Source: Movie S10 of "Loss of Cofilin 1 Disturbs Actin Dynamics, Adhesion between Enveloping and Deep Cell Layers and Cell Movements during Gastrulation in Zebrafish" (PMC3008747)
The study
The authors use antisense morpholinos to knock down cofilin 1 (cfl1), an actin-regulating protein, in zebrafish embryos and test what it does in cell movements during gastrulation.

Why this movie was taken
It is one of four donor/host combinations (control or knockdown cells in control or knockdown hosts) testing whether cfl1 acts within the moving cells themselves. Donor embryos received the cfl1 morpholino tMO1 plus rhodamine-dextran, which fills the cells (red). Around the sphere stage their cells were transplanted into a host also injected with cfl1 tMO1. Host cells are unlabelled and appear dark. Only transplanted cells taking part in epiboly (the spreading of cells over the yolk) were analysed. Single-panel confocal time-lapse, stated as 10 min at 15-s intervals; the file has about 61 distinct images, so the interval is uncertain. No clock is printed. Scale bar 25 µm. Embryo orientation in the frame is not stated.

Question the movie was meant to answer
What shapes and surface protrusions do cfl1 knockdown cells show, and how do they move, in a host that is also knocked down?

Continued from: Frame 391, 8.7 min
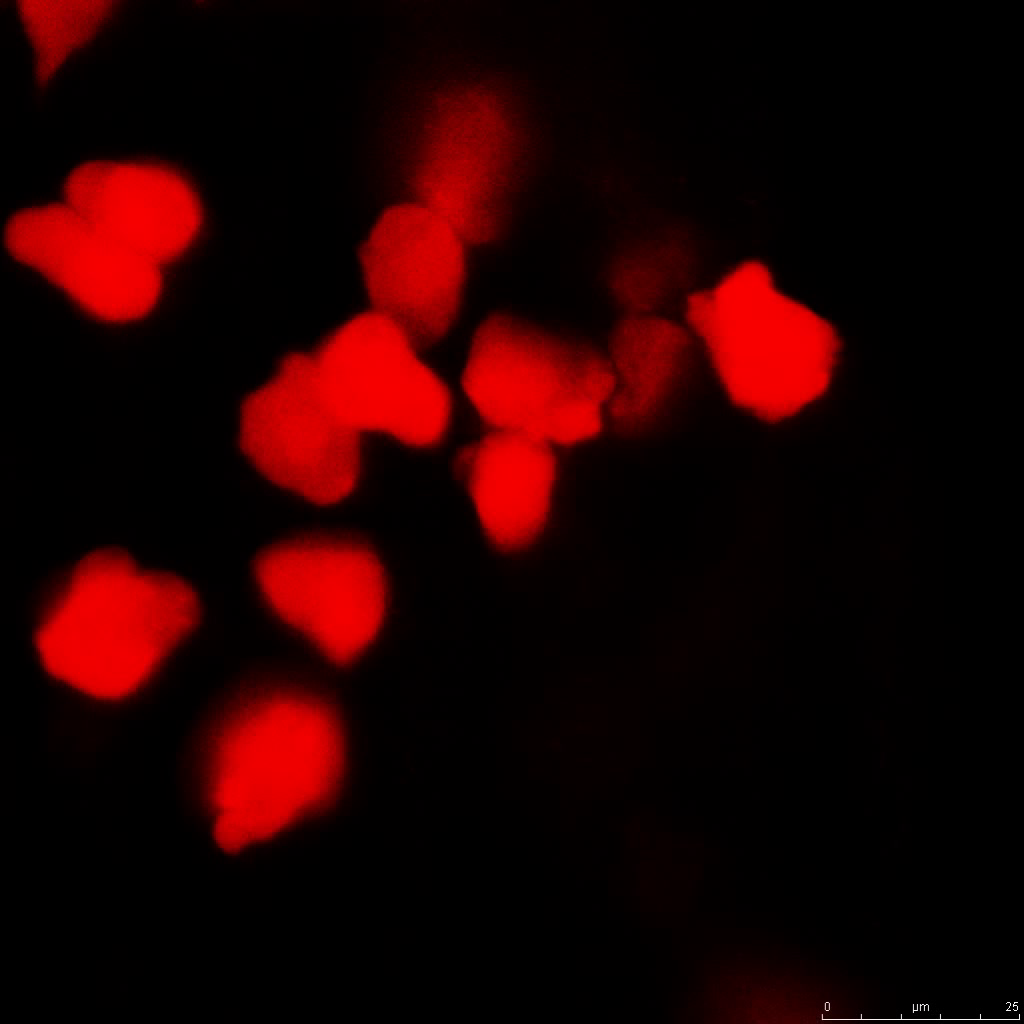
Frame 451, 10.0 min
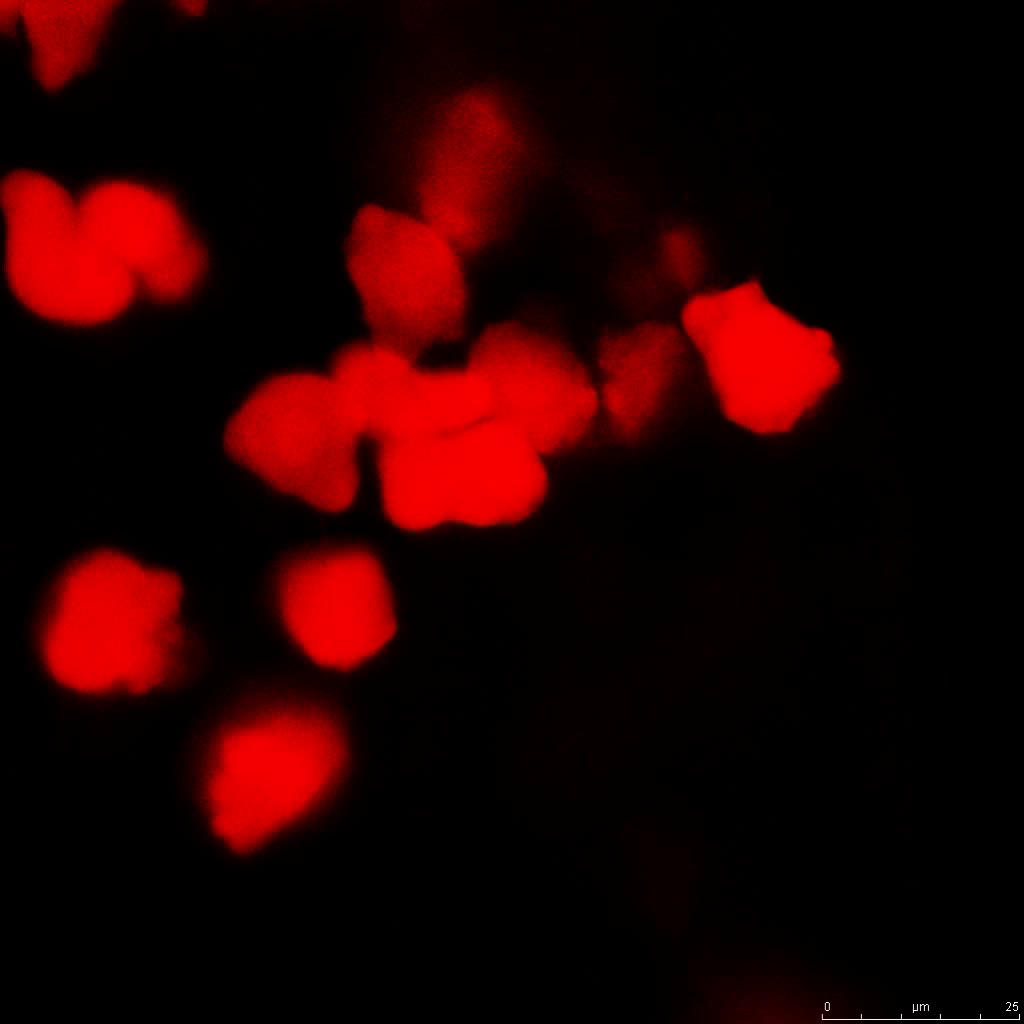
The knockdown cells are still blebbing at the end, and two now use lobes to push into contact with each other. The central oval cell extends the corner it had broadened into an arm about 5 µm longer, reaching the central-right cell while its old body narrows and dims. Cytoplasm probably flows forward as the rear contracts or leaves the focal plane. The lower central-right cell abandons its previous course: it rounds up, spreads sideways beneath this arm, then throws out a lobe of about 4 µm within roughly one frame interval. A thin dark boundary shows that the two remain separate cells.

The left-hand cell again wastes its protrusions, merging old lobes, raising another, then bursting out a side bleb that collapses into a ragged edge. The upper-left pair stays attached as the lower cell's lobe swings upward.

Across the movie, blebs reshape these cells and move some briefly, but rarely in a sustained direction. Whether that results from cofilin 1 loss, in donor or host, needs the other three combinations.

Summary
Gastrulating deep cells deform through a contractile actomyosin cortex attached to the membrane. Cofilin 1 normally recycles actin filaments in that cortex. Here donor and host are both depleted of it, and rhodamine-dextran shows the donors' cytoplasm.

The donors start compact or waisted (0.0 min). By 0.8 min they push out rounded lobes within about one frame interval and reabsorb them over tens of seconds, which fits pressure-driven blebbing followed by cortical contraction. Large lobes arise on changing sides at 2.0 min. The round cell, quiet until then, raises its first cap by 3.3 min, though part of that cell may only then have come into focus. From 4.7 min, some cells pour their bodies into a lobe and shift 4–5 µm, then mostly change direction. One cell of the persistent pair is the exception: it curves about 9 µm around its partner between 3.3 and 7.3 min, its leading lobe stretching into a smooth finger. At 7.3 min an isolated ragged cell has become compact. By 10.0 min two central cells have pushed lobes into contact, the isolated cell is angular again, and blebbing has not stopped. Fading cells may simply be leaving the focal plane.

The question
The movie is clear on shape and surface protrusions: knockdown cells in a knockdown host are rounded to irregular, with broad caps, necked lobes and smooth fingers (2.0, 4.7 and 7.3 min), occasional pointed processes (2.0 min) and several small lobes at once (4.7 and 6.0 min). These look mostly like blebs, although actin and membrane are unlabelled.

Movement is less clear. Cells make short, bleb-led shifts and often change direction (4.7–10.0 min), but focus changes and the unstated orientation prevent judging progress in epiboly.

Alone, the movie cannot show that cofilin 1 loss causes this. In the companion movies, control donors in either host stay angular, with typical outline changes of about 5–9% of cell area in 30 s, whereas knockdown donors in either host change by about 17–21%. This suggests that the blebbing depends on the donor cell's own cofilin 1, but it rests on one movie per combination and this movie's uncertain interval. Control gastrula cells also bleb, and weakening their membrane–cortex attachment enlarges blebs and reduces directionality (PMC2994655), so attachment is a plausible but untested link here.

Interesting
1. Many donor cells, including faint ones, end roughly 5–10 µm toward the same side (0.0 versus 10.0 min), despite blebbing in varied directions. The tissue may carry them, as in epiboly, or the embryo may have drifted. I am fairly sure of the shift but not its cause. Tracking host nuclei, yolk landmarks and donors together would separate these.

2. Central donors become more closely grouped by 10.0 min, and one pair stays together throughout. Contact between donors may outlast blebbing through adhesion, or cells may just be crowded or entering focus. My confidence is low to moderate. Three-dimensional imaging with membrane and E-cadherin labels, and with adhesion reduced, would test it.

3. One cell raised caps repeatedly near one site (3.3–6.0 min), with other blebs between, before blebbing elsewhere. That patch may stay weakly attached to its cortex, but one cell makes this tentative. Faster imaging of actin, myosin and membrane, with activated ezrin or restored cofilin 1, could test whether attachment sets where blebs form.

